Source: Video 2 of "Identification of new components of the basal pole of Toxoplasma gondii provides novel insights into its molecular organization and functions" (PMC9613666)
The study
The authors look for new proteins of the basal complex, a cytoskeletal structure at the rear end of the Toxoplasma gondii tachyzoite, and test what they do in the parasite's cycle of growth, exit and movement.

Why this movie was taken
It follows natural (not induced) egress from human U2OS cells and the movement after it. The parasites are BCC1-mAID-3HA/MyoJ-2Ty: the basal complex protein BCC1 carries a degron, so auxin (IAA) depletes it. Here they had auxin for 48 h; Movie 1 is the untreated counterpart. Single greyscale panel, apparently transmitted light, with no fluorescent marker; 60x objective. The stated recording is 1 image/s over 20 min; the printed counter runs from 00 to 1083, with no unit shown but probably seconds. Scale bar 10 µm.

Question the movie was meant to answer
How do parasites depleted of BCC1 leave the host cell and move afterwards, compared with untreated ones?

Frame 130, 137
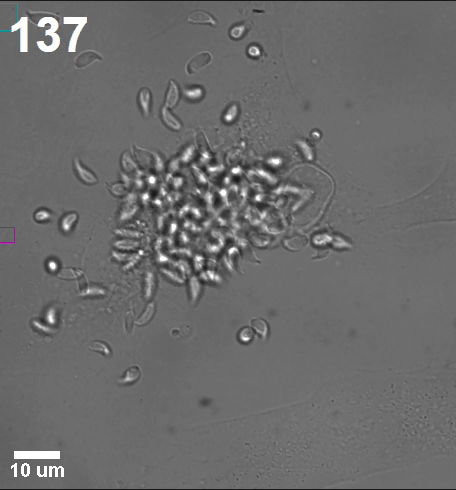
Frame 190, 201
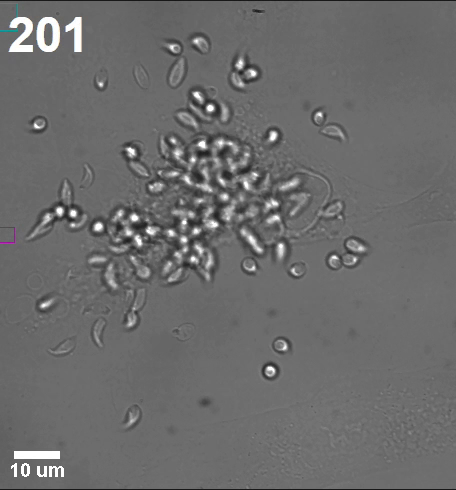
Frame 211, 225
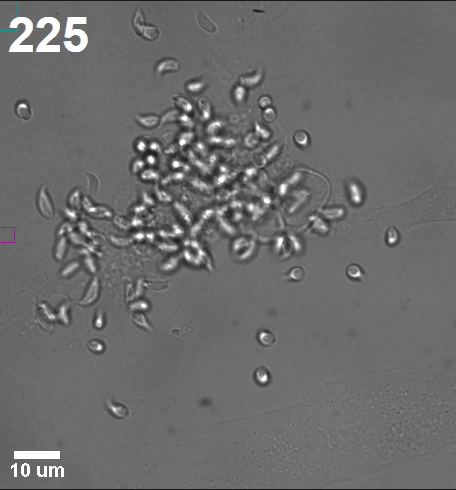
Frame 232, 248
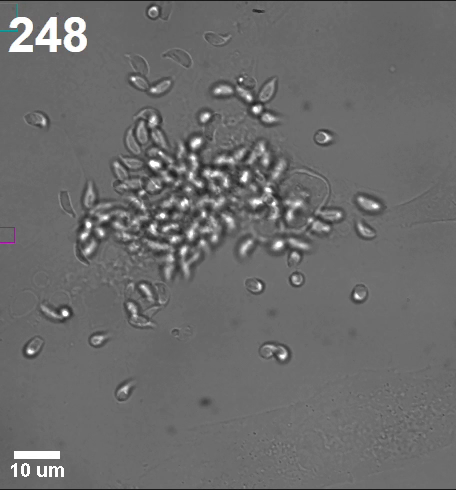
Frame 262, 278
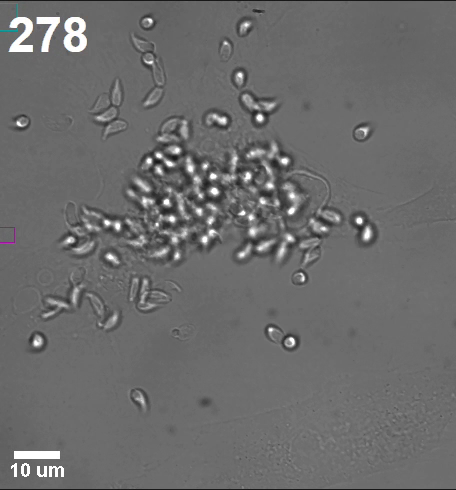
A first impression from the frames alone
One isolated parasite turns for most of the movie inside a patch about 10 µm across. In nearly every sampled frame from about clock 124 to 1083 a single tachyzoite sits in the same small area, roughly 10 by 11 µm, with a different position and crescent orientation each time. Its start and end points are only a few µm apart. Note 7 describes one loop of a far outlier by clock 356; the sheets suggest confinement that lasts some 900 counter units. Circular gliding on a flat surface is well known and could keep a motor-active cell in place with no neighbour, clump or debris to hold it. If circling is this persistent, low net spread need not mean weak motors or sticky contacts. That the cell is the same one throughout is inferred from its isolation, and a flexible anchor at one end would look similar in sparse samples.

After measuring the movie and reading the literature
Lone parasite slowly turns on its rear end
One Toxoplasma cell far from its neighbours stayed for about 15 minutes in a patch some 10 µm wide, leaning up from its blunt end and slowly turning clockwise about seven to nine times, which looks more like slow twirling than circular gliding.

The tests that would tie this motion to BCC1 loss were not done: rates in many isolated cells, wild type plus auxin, and a polarity marker. The result is one cell in one movie, whose treatment is known only from file order.

After leaving its host cell, Toxoplasma may glide in circles on its side, glide helically, or stand on its rear end and twirl. The first reader saw a distant parasite staying in a small patch and suggested persistent circling. The persistence is real. The cell was followed in 448 of 449 decoded frames; from frame 149 its centroid stays within 11.9 x 9.6 µm and ends 3.9 µm from its start.

Close views show a blunt end in focus on the glass and a narrow end raised and blurred. Its heading turns clockwise 8.7 times, or about 6.7 if two fast flips went the other way, near 105 to 138 counter units per turn. All 21 separate 40-frame windows are clockwise, though single steps often reverse (245 to 112). Over 20 frames the blunt end shifts 2.1 µm and the raised end 6.4 µm.

This fits slow, leaning twirling on the posterior end better than circular gliding, which the literature gives as counterclockwise with the cell on its side. But it is not a clean pivot. The cell also moves forward, on average as much as sideways (0.48 and 0.50 µm per 4 frames), so the blunt end travels round a small circle. Some gliding may be mixed in. The handedness check is one fast neighbour read by eye, and a passive cause is not excluded. I put twirling at about 65%.

Staying in place is ordinary: two of two chosen cells in the untreated movie do so for hundreds of frames. One of them turns at least ten times faster; the other's rate could not be read. In the treated movie the one other twirler examined is also fast. Slow turning is therefore 1 of 2 treated cells looked at and cannot be given to the treatment.

The source paper already reports jerky stationary twirling on the posterior pole in treated parasites, and Figure 7 plots fewer movers and a larger circular share. It says treated parasites moved for a shorter time; this cell did not stop, but it is one cell. Figure 6, on basal constriction, was not opened. What remains new is a path and rate for one very slow turner. The reader's point that low net spread need not mean a still cell holds for this cell; that the motors drive it is inferred.

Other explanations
1. Circular gliding on the side, or a mix with it (about 15%). For: forward motion of 0.48 µm per 4 frames and a blunt end moving in a small circle. Against: the leading end is out of focus and raised, sideways rms is larger, and the sense is clockwise on screen; a mirrored image would weaken the last point.
2. Repeated clockwise arcs of helical gliding with flips (about 8%). For: such arcs are clockwise and end with the apical end lifting; fast flips occur at 733-735 and 961-967. Against: the cell is raised nearly all the time and net travel is 3.9 µm.
3. Passive cell on a flexible anchor, turned by random motion or flow (about 10%). For: slow rate, weak single-step bias, slowing at the end. Against: 21 of 21 separate 40-frame windows clockwise, and the pivot relocates. A local swirl was not tested.
4. Different parasites in turn, drift, splicing or focus fault (under 2% together). Against: near-continuous track, no repeated frames, dirt in place.

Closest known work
Nearest: PMC9613666 (source, opened): jerky stationary twirling on the posterior pole after BCC1 depletion. Same behaviour and strain; left as new is only a path, sense and rate for one very slow cell.
PMC3906025 (opened, passages): twirling upright on the posterior end, clockwise; circular gliding counterclockwise; helical gliding in clockwise arcs. Same geometry, no slow case in those passages.
PMC11631758 (opened, passages): twirling as posterior torque; one cell switching modes within minutes.
PMC9181098 (opened, passages): BCC7-depleted parasites twirl normally; another basal protein.
PMC3954763 (opened, passages): MyoA KO parasites move slowly and stop after short arcs; low spread, but by gliding.
PMC5242020 (opened, passage): counterclockwise twirling under jasplakinolide; opposite sense.

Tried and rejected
Early trackers lost the cell or jumped to neighbours. Fast treated neighbour: found in only 67 of 81 decoded frames over a 10 x 5.2 µm box, and the track was lost by frame 521, so its speed is an eye reading. Control B's sense is unresolved: +72 degrees per 2 frames may be an alias of -288. Control A's rate could not be read. My first draft called the two controls both faster, gave only one turn of uncertainty, and omitted the equal forward motion; these are corrected. Searches for slow twirling gave nothing relevant, which does not show absence in print.

